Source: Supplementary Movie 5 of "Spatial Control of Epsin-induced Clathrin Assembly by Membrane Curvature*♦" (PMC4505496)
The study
The authors use purified proteins and artificial membranes, with no cells, to test how the adaptor epsin influences clathrin assembly on membranes of different shape. Narrow lipid tubes containing PIP2 rest lightly on PEG-coated glass in a flow cell. They are coated with rat epsin1, unbound epsin is washed out, and 40 nM Texas Red-labelled clathrin from goat brain is flowed in.

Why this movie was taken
If it is Movie 5, the epsin is the L6W mutant, which has a larger footprint in the membrane than wild type. Movie 3 uses wild-type epsin; Movie 4 adds HSC70, auxilin fragment and ATP. Single greyscale panel, taken to be the clathrin channel (brighter means more clathrin); the membrane dye is not shown separately. Widefield fluorescence, 100x objective, 25 °C. The printed clock runs from 0.1 to 99.9 s, about 0.1 s per frame. Buffer flow can move objects. No scale bar is given.

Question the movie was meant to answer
When and how does clathrin signal appear and distribute along an epsin-coated tube, and what happens to the tube?

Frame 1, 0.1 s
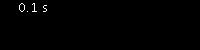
The system is a minimal version of the first steps of clathrin coat formation: a narrow PIP2-containing lipid tube, epsin already bound to it, and clathrin arriving from solution. From other work, epsin's ENTH domain grips PIP2 and folds an amphipathic helix that wedges into the outer leaflet, an insertion that favours curved membrane. Its long, flexible tail carries motifs that catch the terminal domains of clathrin's three-legged triskelia. Clathrin does not bind lipid itself, so epsin has to recruit it; once crowded together, triskelia interlock through their legs into a lattice, which in cells helps shape a coated bud. If this is the L6W mutant, a bulkier residue on the helix enlarges its footprint in the membrane. The experiment asks whether clathrin coats such a tube evenly or assembles at discrete sites, and whether the tube then bends, constricts or breaks.

At 0.1 s no clathrin has detectably gathered on the membrane: the field is uniformly dark, with no line or spots. The tube and its epsin are presumably in place but cannot be seen in the clathrin channel. Either labelled clathrin has not yet reached this stretch, or too little has bound to show at this display contrast.

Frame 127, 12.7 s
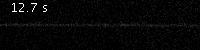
Clathrin is now being captured from solution by the epsin-coated tube, along its whole visible length at about the same time. Its signal is absent at 2.1 s, shows as barely detectable fragments near 4.3 s, and by 8.5 to 12.7 s traces a faint, thin, nearly continuous line. No front sweeps from one end, as expected if epsin lines the entire tube and each stretch offers clathrin-binding motifs.

The surrounding field also brightens slightly, probably because free labelled clathrin is still filling the chamber, so this slow rise reflects delivery as well as binding. The line stands out above that haze, so clathrin is concentrating on the membrane.

The faint beading shifts between moments and, this close to noise and compression limits, does not yet establish assembly sites. Dispersed triskelia held by epsin, or lattices too small to resolve, would both fit. The clathrin-marked tube stays straight, with no convincing break.

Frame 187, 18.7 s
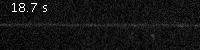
Clathrin keeps accumulating on the epsin-coated tube, slowly and still along its whole visible length. The clathrin line is somewhat brighter than at 12.7 s and has fewer gaps, but the surrounding field has risen too. More free triskelia are therefore probably reaching the chamber, and only part of the gain along the tube need be new binding. With epsin washed from solution, arriving clathrin must rely on the epsin already held by PIP2.

No assembly site has yet established itself: brighter grains along the tube change place from second to second rather than persisting and growing. That fits scattered, epsin-tethered triskelia or very small lattices, before any local cluster outgrows its neighbours.

A faint spot appears away from the tube by 17.7 s and is in nearly the same place at 18.7 s. It is possibly a clathrin aggregate or lipid particle resting on the glass, and nothing shows it came from the tube. The clathrin-marked tube remains straight, without a convincing break.

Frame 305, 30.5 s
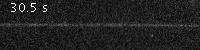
Clathrin is still loading onto the epsin-coated tube, and the first faint, lasting concentrations are emerging within the otherwise diffuse coat. The line is slightly brighter and more continuous than at 18.7 s. The surrounding field has brightened as well, so the gain of bound clathrin over free clathrin is small. Supply is probably still rising as the chamber fills, and the rate seen here cannot be read as epsin's own capture rate.

One weak site holds its place from about 20 s, and another toward one end is fainter still. From about 24 s other faint grains last several seconds and mostly slide the same way along the tube, roughly 0.6 to 0.8 µm/s if the scale bar of the companion wild-type movie applies. They are probably small clathrin clusters, with the epsin beneath them, pushed along fluid membrane by the buffer flow; scattered triskelia would not stay together so long. Small lattices may therefore nucleate well before any is bright.

The spot beside the tube stays in place, dims at times and does not grow, consistent with a particle stuck to the glass rather than an assembling coat. The clathrin-marked tube remains straight, with no lasting gap.

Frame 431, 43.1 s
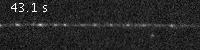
Clathrin on the tube is changing from a diffuse coat into discrete clusters, by two routes. The first bright cluster is absent at 31.9 s and nearly at full brightness by 32.1 s, too sudden for triskelia joining one by one; a pre-formed clathrin aggregate probably landed and was held by epsin. Other clusters brighten over seconds, and by 43.1 s about fourteen dot the tube. Several of them have been fixed since 38 to 40 s.

That gradual, in-place rise fits nucleation: epsin-tethered triskelia probably become crowded enough for their legs to interlock, and small lattices then hold and gather more clathrin. Dim signal persists between clusters, so clathrin may come from neighbouring membrane, from solution, or both.

The bright newcomer leaves its landing place near 35.5 s and travels along the tube until about 41 s, while a fainter cluster stays behind. Most other moving clusters shift the same way between 36 and 40 s, so flow probably pushes them along fluid membrane and the fixed ones are anchored. The particle on the glass stays put, so this is not stage drift. The tube remains straight, without a convincing break.

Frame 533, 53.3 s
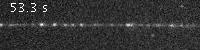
Clathrin clusters now behave as two populations: several hold their places while others move along the tube between them. At least eight keep nearly fixed positions through 53.3 s, supporting stable local assemblies. They may be lattices gripping many epsins, or clusters pinned where the tube touches the glass.

One bright cluster approaches a fixed neighbour by about 44.5 s, backs away by 46.5 to 48.1 s, then returns, and by 53.3 s the two nearly touch as one elongated bright patch. The cluster that landed earlier resolves near 45 s into a resident and a wandering neighbour, which joins it again by about 51 s. Such meetings could let lattices fuse, but the optics cannot tell fusion from close contact. Motion now runs both ways, so diffusion on fluid membrane, or flow that varies, fits better than a steady push.

Clusters can also loosen: one that is bright toward the end of the tube at 43.1 s becomes two fainter spots by 44.3 s, and one of these continues along the tube, so it need not have detached. Dim clathrin still links the clusters, and the tube remains straight, with no convincing break.

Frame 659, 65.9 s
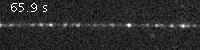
Clathrin keeps adding to the tube, and almost all of the gain goes into discrete assemblies rather than the stretches between them. The surrounding field stopped rising clearly by about 50 s, yet clathrin on the tube gains roughly a fifth between 53 and 65 s. The assemblies are therefore still growing from a roughly steady supply. Their number stays near sixteen, while most brighten. Signal in the dim stretches stays about constant, as if epsin-held clathrin there is replaced about as fast as it is lost to lattices.

The two clusters that nearly touched at 53.3 s are one bright spot by about 55 s, roughly as bright as both together. A fainter cluster sits beside this spot from about 56.5 to 60 s and then rejoins it. Lasting association, perhaps fusion of lattices, is likely, although clusters closer than the optical limit would look the same.

A mobile cluster enters from the edge of view at about 63.8 s, crosses one faint resident near 64.5 s and overlaps the next by 65.9 s. That site brightens because of this arrival, not local growth. At least two other clusters shift slowly along the tube. With no membrane signal, dim stretches cannot be read as breaks or constrictions; the line remains straight.

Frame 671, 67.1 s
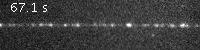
The clathrin assemblies mostly hold their places over this short interval, as expected if lattices exchange and move slowly once formed. The strongest one, formed where two clusters met, stays single and fixed, and most neighbours keep their spacing, with faint clathrin still between them. The bright assembly near one end of the visible tube weakens, spreads and brightens again within about a second. Its brightness at 65.9 s is therefore not evidence of growth; small movements, close neighbours or focus changes could produce the same flicker.

The new feature is in solution: from 66.9 s the surrounding field brightens unevenly, starting toward one end and reaching further along by 67.1 s. A denser pulse of labelled clathrin, or an out-of-focus aggregate drifting past, would fit, so my suggestion that delivery was levelling off is now less secure. The clusters do not brighten clearly with it, so no matching burst of capture is evident yet. The tube stays straight, with no convincing break.

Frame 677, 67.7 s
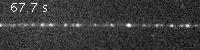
The clathrin assemblies mostly persist unchanged over this half second, but near one end of the tube a mobile cluster lets go of the resident it had been overlapping. The dominant signal sits at that resident through 67.3 s, is shared about equally with the next site outward at 67.5 s, and by 67.7 s lies at the outer one, where a fainter cluster already sat before. The inner resident remains, dimmer. Contact between clusters can therefore last more than a second and still be reversible, so overlap alone does not mean that the legs of two lattices have interlocked. The shift is too fast to suggest one coat disassembling and another growing.

The haze in solution passes along the tube: it clears where it was strongest at 67.1 s while the opposite end becomes brighter. That favours a transient object, perhaps an out-of-focus clathrin aggregate carried by flow, over a lasting rise in supply. Faint clathrin between clusters looks more continuous beneath it, but this could be added haze, so no new capture is established. The strongest assembly stays fixed, and the tube remains straight, with no convincing break.

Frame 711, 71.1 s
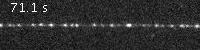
Clathrin is being reorganised along the tube while the total on it continues to rise slowly. Near one end, the mobile cluster leaves both residents after 67.7 s and moves outward until about 70 s. It then rocks rapidly back and forth close to the edge of view, where it lies at 71.1 s. It is hard to separate around 69 s, so its identity is probable rather than certain. The two residents remain behind, which supports a mobile lattice among more anchored ones.

Toward the opposite end, a stretch of faint clathrin gives way to a spot at about 69.3 s. It is compact by 69.7 s, brightens and holds its place through 71.1 s. Epsin-held triskelia may have condensed there. The haze lingered longest over this end, however, so a small aggregate settling from it is also possible, as is a meeting of faint mobile lattices.

The haze fades by about 70 s and the solution returns to its earlier level, confirming a passing pulse rather than a lasting rise in supply. The strongest assembly stays fixed, and the tube remains straight, with no convincing break.

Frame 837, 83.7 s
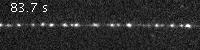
Fixed assemblies are now capturing the small mobile clusters that wander between them, while total clathrin on the tube still rises against a steady solution signal. Near one end, the mobile cluster rocks rapidly between its nearest resident and the edge of view until about 81 s. It touches the resident at 81.1 s, the two form one elongated bright patch by 81.3 s, and by 83.7 s the patch is more compact. Its brightness is close to that of the two together, so clathrin is pooled rather than lost. Interlocking of the two lattices' legs is probable, though under three seconds of contact cannot prove it. A second cluster lies at the edge for part of this time, so identity is not certain throughout.

In mid-tube, a faint cluster zigzags between two residents and seems to join one near 79 s, which brightens at that moment and stays brighter. Two other residents brighten abruptly, near 76.7 and 82.7 s, possibly by similar captures.

Rocking without net travel suits diffusion on fluid membrane, penned in by anchored neighbours. The strongest assembly holds its place. The stretch the mobile cluster left keeps only faint signal, which is not evidence of a break. The tube remains straight.

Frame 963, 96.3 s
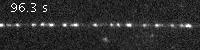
Most clathrin assemblies keep their place and spacing over these 12 s, as expected of lattices holding many epsins or pinned where the tube touches glass, but clathrin still moves between them. In mid-tube, the resident that brightened near 82.7 s abruptly dims at about 85.2 s while its neighbour, a short way along, gains about as much and stays brighter. Probably a small mobile cluster overlapped the first for about 2.5 s, left, and was held by the second, so capture can be temporary. The joined assembly near the end of view stays one bright patch through 96.3 s, which strengthens the case for lasting contact there.

Assembly has not stopped. Beyond the strongest, still fixed cluster, a site that had held only weak, intermittent signal strengthens steadily from about 88 s and is distinct at 94.1 and 96.3 s, while a faint neighbour fades. Local growth fed by neighbouring epsin-held clathrin is probable. The total on the tube is also still rising. The whole tube blurs briefly near 87 and 88.5 s through focus, not loss of clathrin.

Blurred spots away from the tube at 92.1 and 96.3 s are probably aggregates passing in solution; neither is seen leaving the tube. Faint clathrin still links many clusters, and the tube remains straight, without a convincing break.

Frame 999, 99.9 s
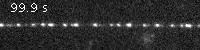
Clathrin ends the movie held in discrete, mostly stationary assemblies on the epsin-coated tube, with no clear growth or loss over these last seconds. The strongest cluster and the joined patch both stay in place, so that contact has now lasted about 19 s; fusion remains probable but unresolved. Faint clathrin between clusters only flickers. A spot at the tube's far edge, also visible for part of the previous interval, returns from about 97.5 s and is clear by 99.9 s, probably a mobile assembly moving in and out of view. Blurred objects beside the tube shift and vanish, supporting passing aggregates, while the particle on the glass stays fixed.

Overall, epsin first captures clathrin along the whole tube, then local assemblies emerge and keep growing while the signal between them hardly changes. Small clusters move, meet and are captured, sometimes only briefly. That fits triskelia crowding until lattices nucleate, joined by some aggregates that probably landed ready-made. The tube stays straight without a convincing break, but constriction cannot be judged without the membrane signal, nor can any effect of L6W from this single tube.

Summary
Epsin, held on a narrow PIP2-containing tube, captures clathrin from solution, and crowded triskelia then probably interlock into lattices. No clathrin is detectable at 0.1 s. From about 4 s a faint line appears along the whole visible tube without a travelling front, and it strengthens while free clathrin also rises in the chamber. A weak fixed site shows from about 20 s, and from about 24 s faint clusters slide mostly one way, probably pushed by flow. A bright cluster appears within 0.2 s at 32.1 s, most likely a landed aggregate; others brighten gradually in place, giving about fourteen by 43.1 s. After about 50 s the solution signal is steady, yet clathrin on the tube rises by about three quarters by the end. Nearly all of this gain is in the assemblies, while the dim stretches stay about constant. Small mobile clusters wander between fixed ones and are captured: two met near 53 s and became a single spot, and another pair joined at 81.1 s and stayed together to the end. Other contacts, at 65.9 to 67.5 s and 82.7 to 85.2 s, came apart. By 99.9 s clathrin sits in about eighteen discrete, nearly stationary assemblies. The clathrin-marked tube stays straight, without a convincing break.

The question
The movie answers partly. Clathrin's timing and distribution are clear: none at 0.1 s, a thin, nearly continuous line by 8.5 to 12.7 s, faint clusters from 20 to 30 s, then bright discrete assemblies from 43.1 s onward. How they form is inferred: nucleation and growth fit the gradual rise of fixed sites, while at least one early cluster probably arrived ready-made. The tube's fate is only weakly answered. The line stays straight and no fragments separate, which argues against scission followed by separation. Without membrane signal, constriction or a cut with the ends held in place would be missed. The companion wild-type movie also shows a continuous line first and clusters later. Its clusters slide together along the tube, whereas most here are fixed after about 40 s. In other work L6W binds membrane more tightly and fragments liposomes somewhat better than wild type (PMC3465558), but one tube each cannot separate a mutant effect from chance sticking to glass.

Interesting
1. Faint lasting clusters appear about 16 to 20 s after clathrin is first detected, and bright ones later. This may be a nucleation lag set by local triskelion density. I am moderately sure of the delay, less of its cause, because supply was still rising and faint early clusters could be missed. Varying clathrin concentration with rapid exchange, and testing assembly-defective clathrin, would separate these.

2. Mobile clusters first drift one way, later rock back and forth between fixed neighbours, and some meetings last about 19 s while others last about 2 s. Flow and diffusion on fluid membrane probably both act; lasting meetings may be fusion. Mobility and reversible contact are clear; fusion is uncertain. Tracking with flow stopped, on suspended tubes, plus two-colour clathrin and super-resolution, would test this.

3. Assemblies keep growing while the clathrin between them neither builds up nor visibly runs out. The diffuse coat may be a steady feeder pool, refilled from solution as lattices draw on it; direct addition to lattices would look similar. The constant level is fairly clear; the route is a guess. Labelling epsin and membrane, bleaching single clusters or the stretches between them, and removing free clathrin would distinguish these.

